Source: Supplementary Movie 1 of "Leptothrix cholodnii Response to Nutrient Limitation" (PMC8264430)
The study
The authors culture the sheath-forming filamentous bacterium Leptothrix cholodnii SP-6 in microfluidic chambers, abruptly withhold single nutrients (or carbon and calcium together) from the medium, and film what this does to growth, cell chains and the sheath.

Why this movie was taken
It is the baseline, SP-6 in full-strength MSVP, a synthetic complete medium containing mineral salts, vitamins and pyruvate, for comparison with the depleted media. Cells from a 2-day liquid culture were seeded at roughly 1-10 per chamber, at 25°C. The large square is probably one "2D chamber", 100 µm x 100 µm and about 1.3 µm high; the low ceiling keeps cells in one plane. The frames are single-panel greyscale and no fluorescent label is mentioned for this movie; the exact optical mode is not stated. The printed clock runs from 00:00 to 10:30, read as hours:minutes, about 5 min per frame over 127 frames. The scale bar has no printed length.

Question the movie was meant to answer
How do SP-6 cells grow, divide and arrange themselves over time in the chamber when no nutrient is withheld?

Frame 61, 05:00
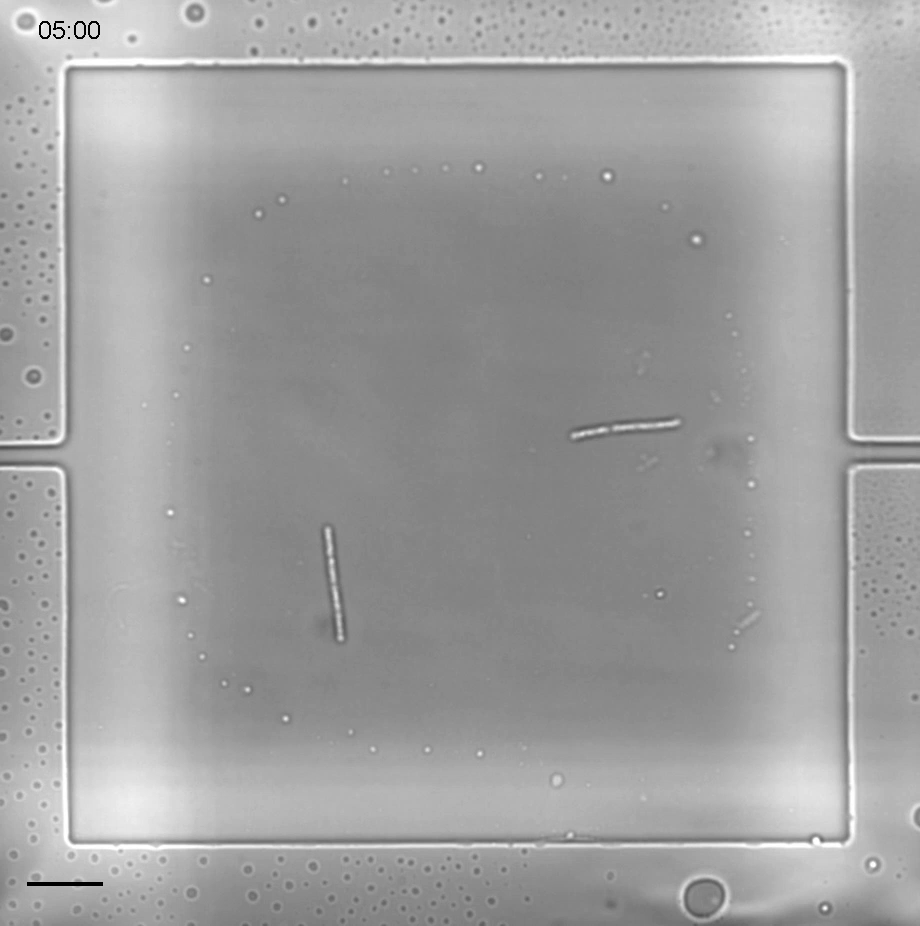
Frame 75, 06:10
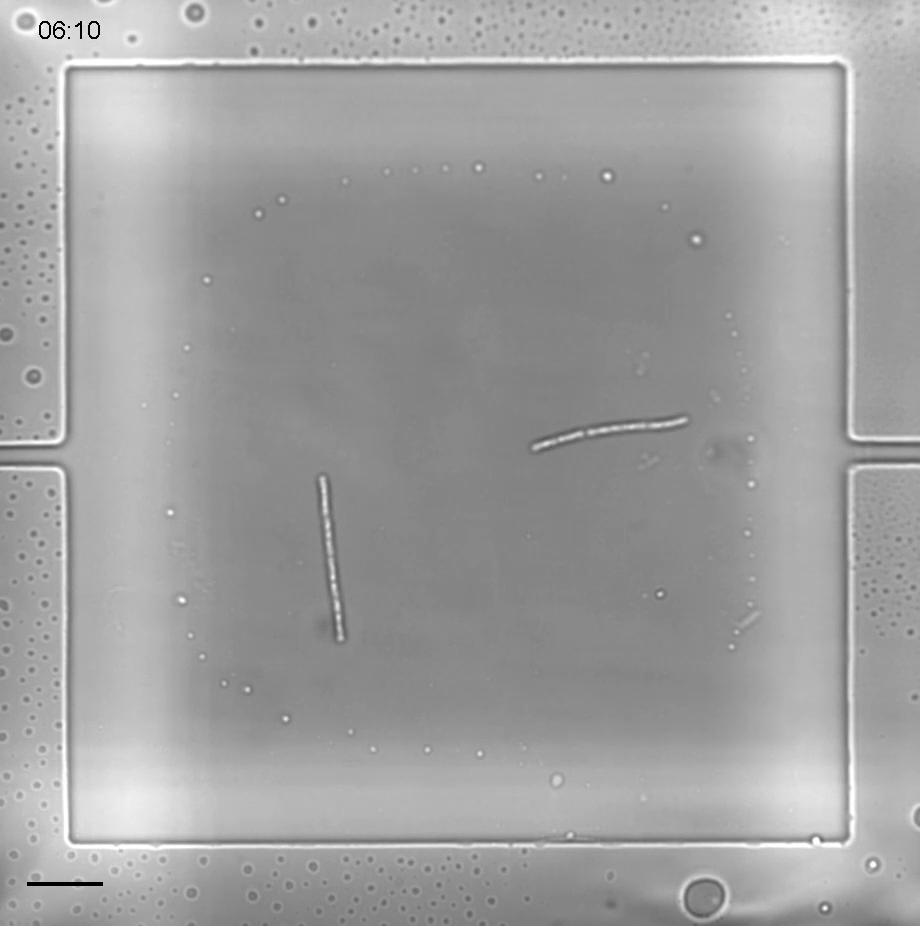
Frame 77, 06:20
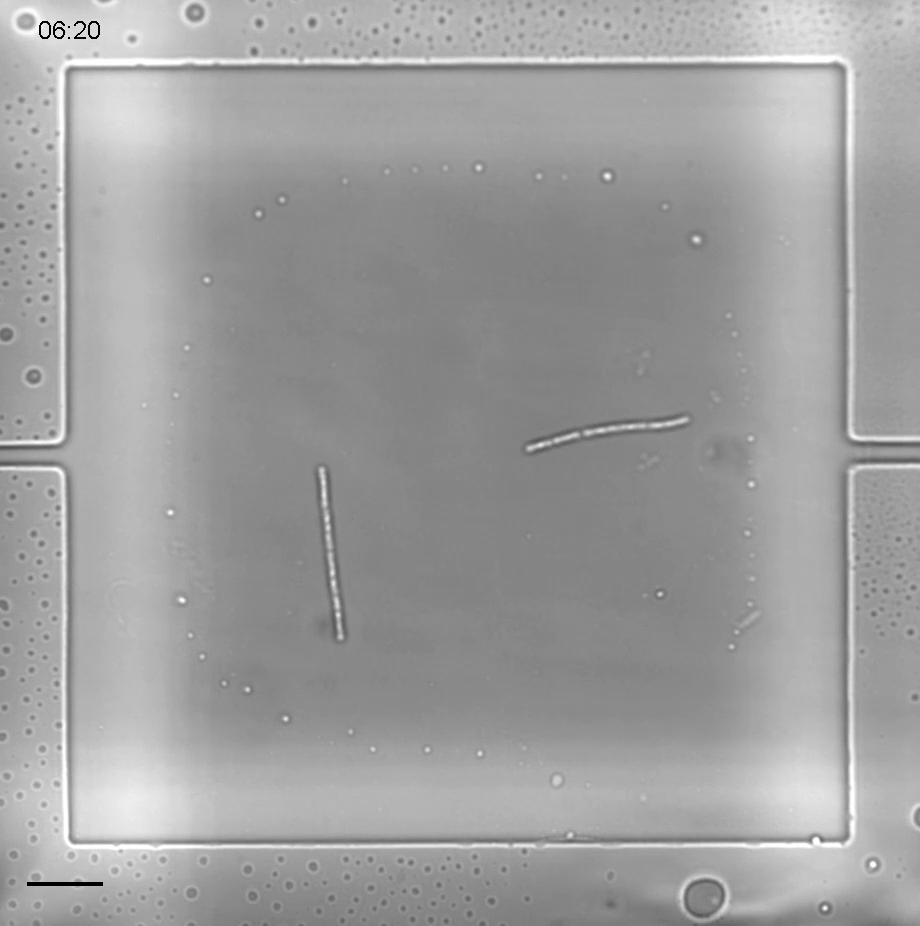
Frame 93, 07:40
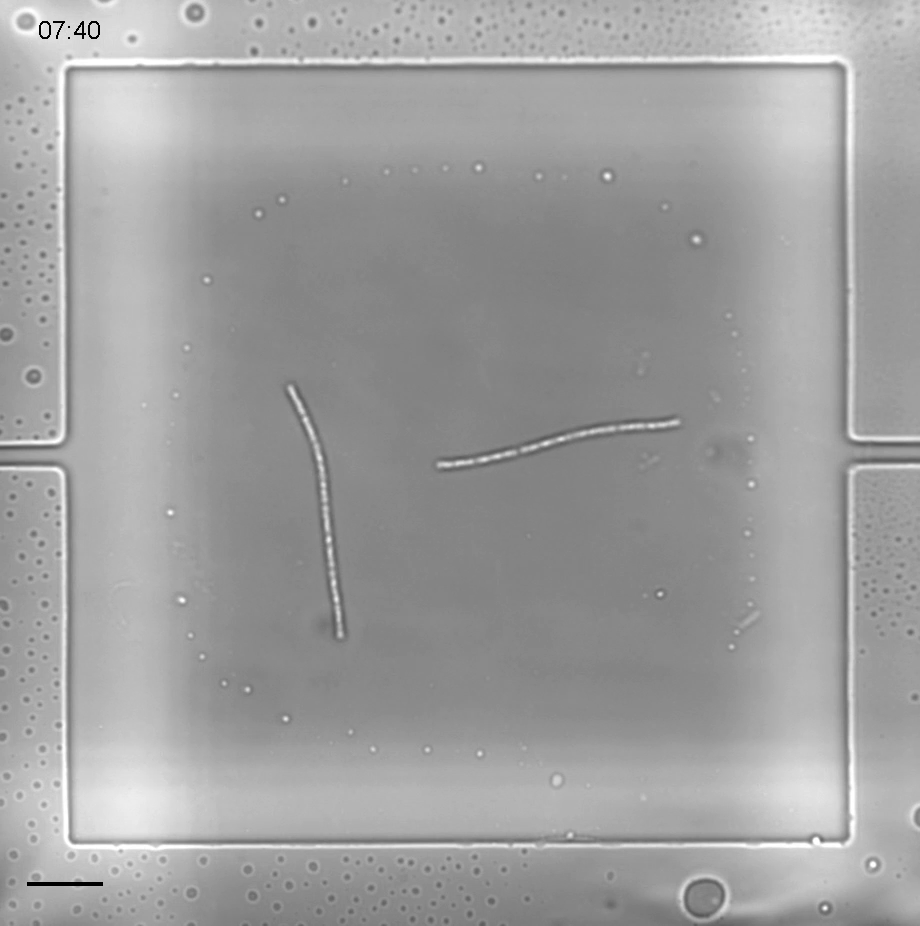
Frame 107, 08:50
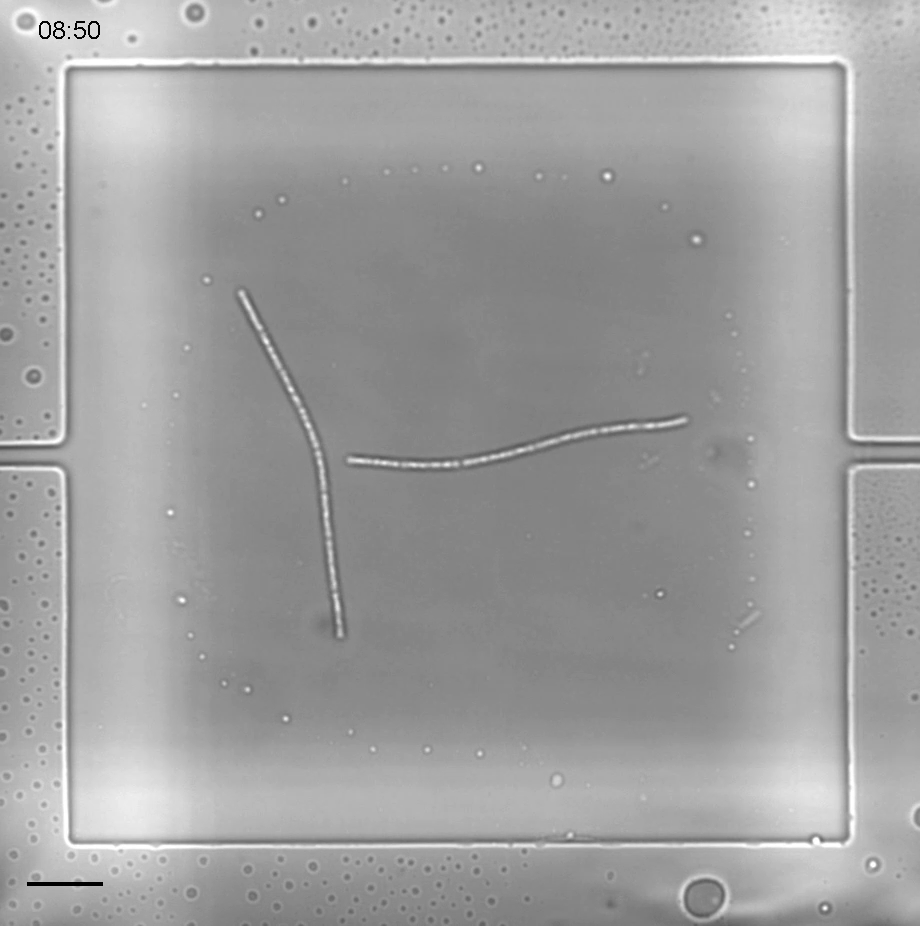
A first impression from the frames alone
Filaments extend as if on rails: new length threads through stationary bends and long chains do not buckle. Seen: about 50 µm of new length is pushed through the chamber, yet each bend stays where the tip first made it, and a chain of about 70 µm held at one pole does not buckle sideways. Known: elongating bacterial chains elsewhere often buckle or fold when drag compresses them. Inference: sideways motion is resisted much more than sliding. One specific possibility is that a thin, invisible sheath is glued to the surface as a tube, cells slide inside it, and only the tip lays new sheath. Alternatives are surface-bound fibrils outside a moving sheath, or simple friction under the low ceiling.

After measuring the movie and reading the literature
Growing bacterial chains slide along fixed tracks
In all seven bacterial chains measured before any wall impact or breakage, growth carried cells lengthwise along the path the tip had made with almost no sideways shift, which the source paper already attributes to attachment to the chamber floor and ceiling.

Untested first: nothing here shows directly that the sheath stays still in full medium while cells pass through it. That needs a timed sheath label, which these movies lack. What is seen is the behaviour of the cells.

Leptothrix cholodnii grows as a chain of cells inside a self-made sheath. The first reader thought growing chains run as if on rails. In this movie 2 of 2 filaments do. With the stage steady to 0.04 px, the bent left filament gained about 56 µm while measured points on its path shifted sideways by at most 0.06 µm, and the right filament by at most 0.1 µm over the part measured. The newest stretch near each tip is only spot-checked. Septa stream outward through the fixed bend as the chain stretches evenly, doubling about every 2.5 h.

One part is wrong. The chains are not firmly held at a pole: the right filament's pole wandered about 2 µm in step with its interior and, after its tip struck the other filament, moved outward about 8 µm. The paper says impeded tips bend or reverse.

The fixed path repeats in 4 of 4 filaments in sodium-free medium and in the one filament measured in carbon-free medium, where a detached tip cell goes out and returns on the same line, leaving an empty stationary tube. The calcium-free filament is less tidy. It too kept its path before touching the wall, and was displaced about 1-2 µm only after impact and breakage; some of its readings are noisy. So it argues only weakly against the low ceiling as the cause.

The best explanation remains a sleeve of sheath fixed to floor and ceiling, about 65%, probably helped near the tip by loose fibrils, since the paper's label is absent there. Fibrils outside a moving sheath, or friction under the ceiling, are not excluded.

This is not new. The paper states that filament shape in full medium stays unchanged because attachments to floor and ceiling support it, credits Kunoh et al. 2020, and describes a tip-laid track that trailing cells follow. Growth at all positions with sheath elongation at its end is credited to Takeda et al. 2012 in another paper. Neither earlier paper could be opened, and Supplementary Figure 1, which shows this experiment, was read only as a legend. What this check adds is numbers.

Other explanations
1. Surface-bound fibrils outside a sheath that moves with the cells, about 20%. FOR: resists sideways motion and needs no mature sheath near the tip. AGAINST: one empty stationary tube in Video 5, in carbon-free medium only.
2. Friction or confinement under the 1.3 µm ceiling, about 13%. FOR: the chamber design is shared, and the calcium-free filament was also stable before impact. AGAINST: after impact that one filament moved about 1-2 µm sideways (overlays at frames 450 and 500). The control is poor: it also broke and pressed on a wall, and F2 here pressed on a filament, not a wall.
3. Artefact (drift, path fitted to its own data), under 2%: drift at most 0.04 px; one fixed path for all frames; the same method shows displacement in Video 10.

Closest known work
Nearest, opened: PMC8264430, the source. Same fixed shape, same cause, same tip-laid track. Left as new: only the measured size of the drift and the septal kymographs.
Kunoh et al. 2020: credited there for floor and ceiling attachment; not found in PMC, not opened.
PMC5037351 (passages opened): another Leptothrix strain; cites Takeda et al. 2012 for L. cholodnii cells dividing at every position while the sheath elongates at its end. Differs in studying moving, aggregating fragments. Takeda 2012 was not opened; that it pulse-labelled the sheath is only a recollection.
PMC11178357 (search opening only): gliding cyanobacteria that self-buckle; a contrast.
PMC13506060 (search opening only): bacterial chains in liquid crystal that eventually buckle.

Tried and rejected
Stage drift as the cause. A first-frame-median background removed F2's founder cell and made its pole look fixed; raw high-pass images show it moves. Offsets where F1 and F2 touch are jumps to the neighbour and were excluded from F1. Video 10 numbers are noisy: at frame 400, s=20-60 reads 18 and 9.5 px but 10 frames later -4 and 0.2, so that value is a false jump; late values of 14-18 px at other positions may be a neighbouring fragment. The claim of displacement rests on the frame 450 and 500 overlays. Video 12 was not measured. The earlier wording that the rail is simply lost without calcium was narrowed, because the filament was stable before impact.

